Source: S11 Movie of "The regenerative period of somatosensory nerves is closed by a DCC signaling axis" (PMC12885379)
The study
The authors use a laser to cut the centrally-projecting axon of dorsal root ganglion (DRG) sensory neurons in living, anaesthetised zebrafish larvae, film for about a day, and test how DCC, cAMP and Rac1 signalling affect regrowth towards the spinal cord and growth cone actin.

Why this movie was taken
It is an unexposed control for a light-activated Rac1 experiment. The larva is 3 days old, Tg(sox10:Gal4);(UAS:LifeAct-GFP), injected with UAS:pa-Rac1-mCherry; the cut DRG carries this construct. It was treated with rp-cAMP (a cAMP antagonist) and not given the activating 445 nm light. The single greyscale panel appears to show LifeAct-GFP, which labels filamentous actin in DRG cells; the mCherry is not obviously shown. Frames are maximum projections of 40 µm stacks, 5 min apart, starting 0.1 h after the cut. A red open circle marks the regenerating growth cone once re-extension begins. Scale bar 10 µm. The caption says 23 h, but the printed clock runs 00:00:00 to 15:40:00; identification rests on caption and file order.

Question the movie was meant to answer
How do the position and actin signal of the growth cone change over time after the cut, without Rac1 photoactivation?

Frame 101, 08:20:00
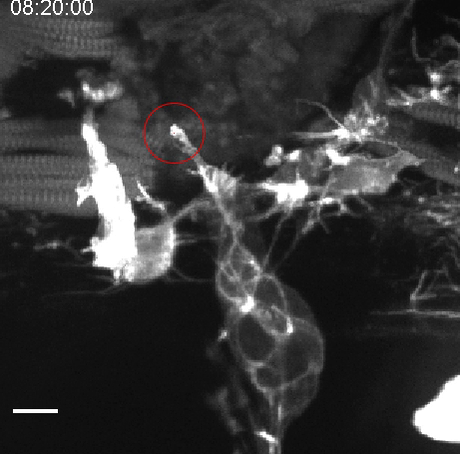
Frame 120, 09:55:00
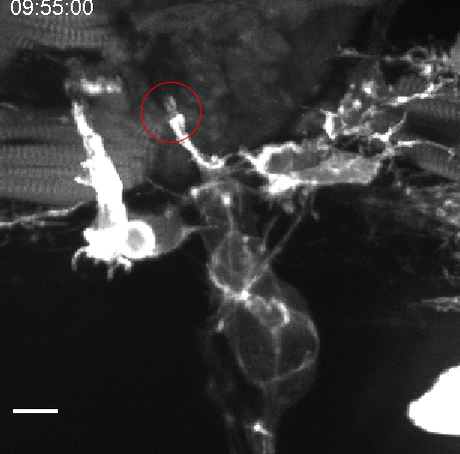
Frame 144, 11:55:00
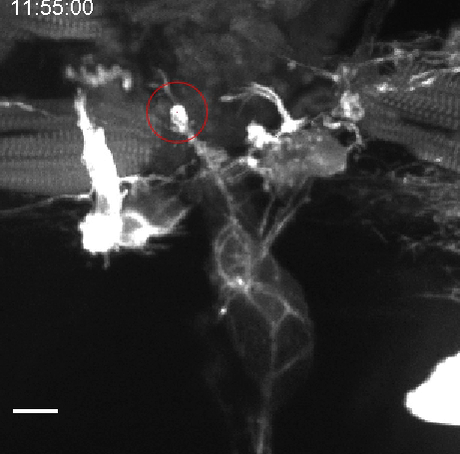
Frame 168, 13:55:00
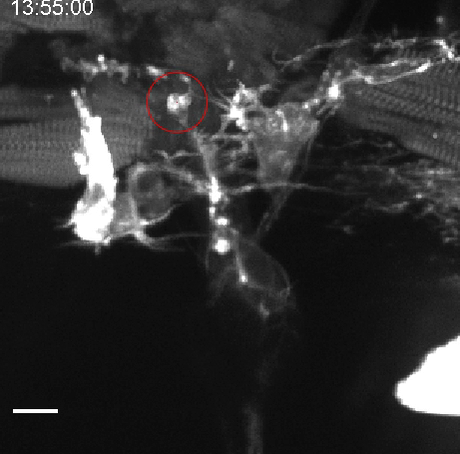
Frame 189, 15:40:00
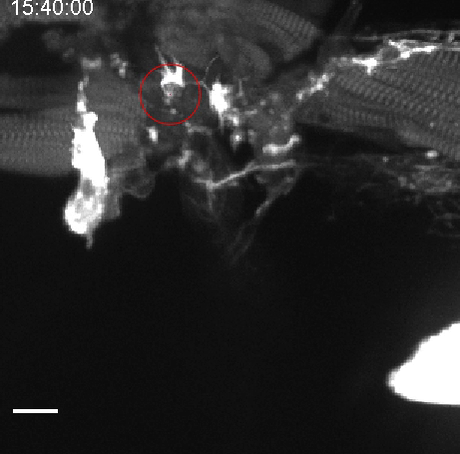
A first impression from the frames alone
A T-shaped filopodial end meets a dorsal actin bar that later becomes the bright cap. Seen: a filopodium from the bulb appears at 10:50, forks, and ends on a short longitudinal bar at 12:05-12:25. The link is lost at 12:35, the bar thickens over the bulb by 14:05, and the two merge around 15:00 into a cap with short dorsal filopodia while the old bulb dims. Established: DRG central axons branch longitudinally in the dorsal tract. Inference: actin assembly may have moved from a stalled core into a new site at a filopodial tip, or another cell may have taken over this position.

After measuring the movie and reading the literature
Forked axon end becomes a bright cap
In one zebrafish larva, a regrowing sensory axon appeared to fork at the edge of the spinal cord, a fork the authors already label as bifurcated axons, and within about an hour the fork was a bright actin cap above a fading older tip.

The limits come first. This is one event in one larva; none of five other movies showed the whole sequence in the frames sampled. Whether the structures share a depth, or a cell, cannot be tested in maximum projections with one label.

What is seen: a regrowing sensory process stalled near the spinal cord boundary as a compact actin-rich bulb. From 10:50 the bulb put out forked filopodia. At 12:00-12:10 these ended on a short bar along the body axis, 3-5 µm wide and about 9-10 µm from the bulb, in a place that had been dark. By eye a link joins them in four frames up to 12:25; against shifted control paths only the 12:25 frame is clear. No link was detected in six frames tested from 12:35 to 13:30, and it returned between about 13:45 and 14:10. The bar widened to about 11 µm, joined the bulb between about 14:40 and 15:00, and by 15:15 was a saturated cap, while the bulb had lost over a third of its brightness.

Most of this is already printed. Figure 6F shows this larva; its 14 hpi panel looks like frame 172, and arrows mark the arms as bifurcated axons. In development, axons stall here with central actin, return to filopodia with bright tips, and bifurcate, which was the criterion for entry. The simplest reading is a fork of the cut ganglion's axon, about 0.65 likely. A clear fork also occurs in the Rac1-photoactivated movie, so it is not specific to this control.

What I did not find in the paper is the sequel: the arms condense into a cap instead of becoming long tract axons before the file ends at 15:40. The claim that actin moved from bulb to tip is untested. The ganglion body fades from 80 to 4 grey levels while muscle holds steady, so loss of depth may account for some of the bulb's dimming. Another labelled cell reaches towards the site after about 13:05, and oligodendrocyte-lineage cells are known to contact the entry zone in this reporter; I leave that rival at 0.25.

One practical point: the red circle stays on the old bulb. Over frames 178-189 its core averages 97 and a spot 5 µm dorsal 144, though the order is reversed at frames 179 and 182 and consistent only from 183. Whether this affected the published trace is unknown, since I could not match one. Interest is low to modest.

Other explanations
1. Another sox10-labelled cell process makes all or part of the cap and merges in projection (about 0.25). For: lost link; a process-bearing cell on the right sends processes towards the site from about frame 158 and nears the cap by 181-184; oligodendrocyte-lineage cells contact the DREZ in this reporter. Against: the bar begins before those processes reach it, from a forked filopodium; fork and bulb look continuous at 172-173. I did not segment that cell.
2. The pigment-like column's dorsal row extends over the bulb (about 0.05). For: same height; faint bridging at frames 163-166. Against: x 130-150 is dark when the bar appears.
3. A second axon of the same DRG makes the cap (within the 0.65; not separable). The authors report secondary axons, for movie S6.
4. Depth drift: about 0.4 as a contributor to the bulb's dimming (DRG body 80 to 4), about 0.05 as the whole explanation, since it does not make forks or a new bar and muscle is steady.

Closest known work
Nearest: PMC12885379 (source, opened): same larva, same T, labelled bifurcated axons. Left over: only its time course, that is the onset near 12:00, the period with no detectable link, and the later cap, in one larva.
PMC6362287 (opened): developing pioneer axons, same reporter; stall with central actin at the DREZ, then filopodia with brightest actin at the tips; bifurcation counted as entry. Same order; differs in being development, with the concentrate dispersing rather than a new cap forming.
PMC6996490 (opened): regenerating DRG axons, same reporter, transient actin peaks (26 min) at the DREZ. Same assay; no bar-to-cap sequence in the passages read.
PMC9207214 (opened): sox10+ oligodendrocyte-lineage cells contact the DREZ after axon entry; supports the other-cell rival.
Five searches gave no closer case.

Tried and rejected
Shifted-path link test: positive at frame 150, at 166 marginally, and at 171 on; it missed links visible by eye at 147 and 149 and was below null at 169, so its negatives are weak. A first link test with unmatched background was not used. The gap-row control strip was contaminated by neighbouring processes. Paper-style peak detection at the circle gave one 160 min run (frames 141-172), but the file is saturated 8-bit and truncated, so it is not comparable with published durations. Column extension and bleaching rejected. Depth drift could not be rejected for the bulb's dimming. Not done: segmenting the right-hand cell, frame-by-frame scoring of the other five movies.

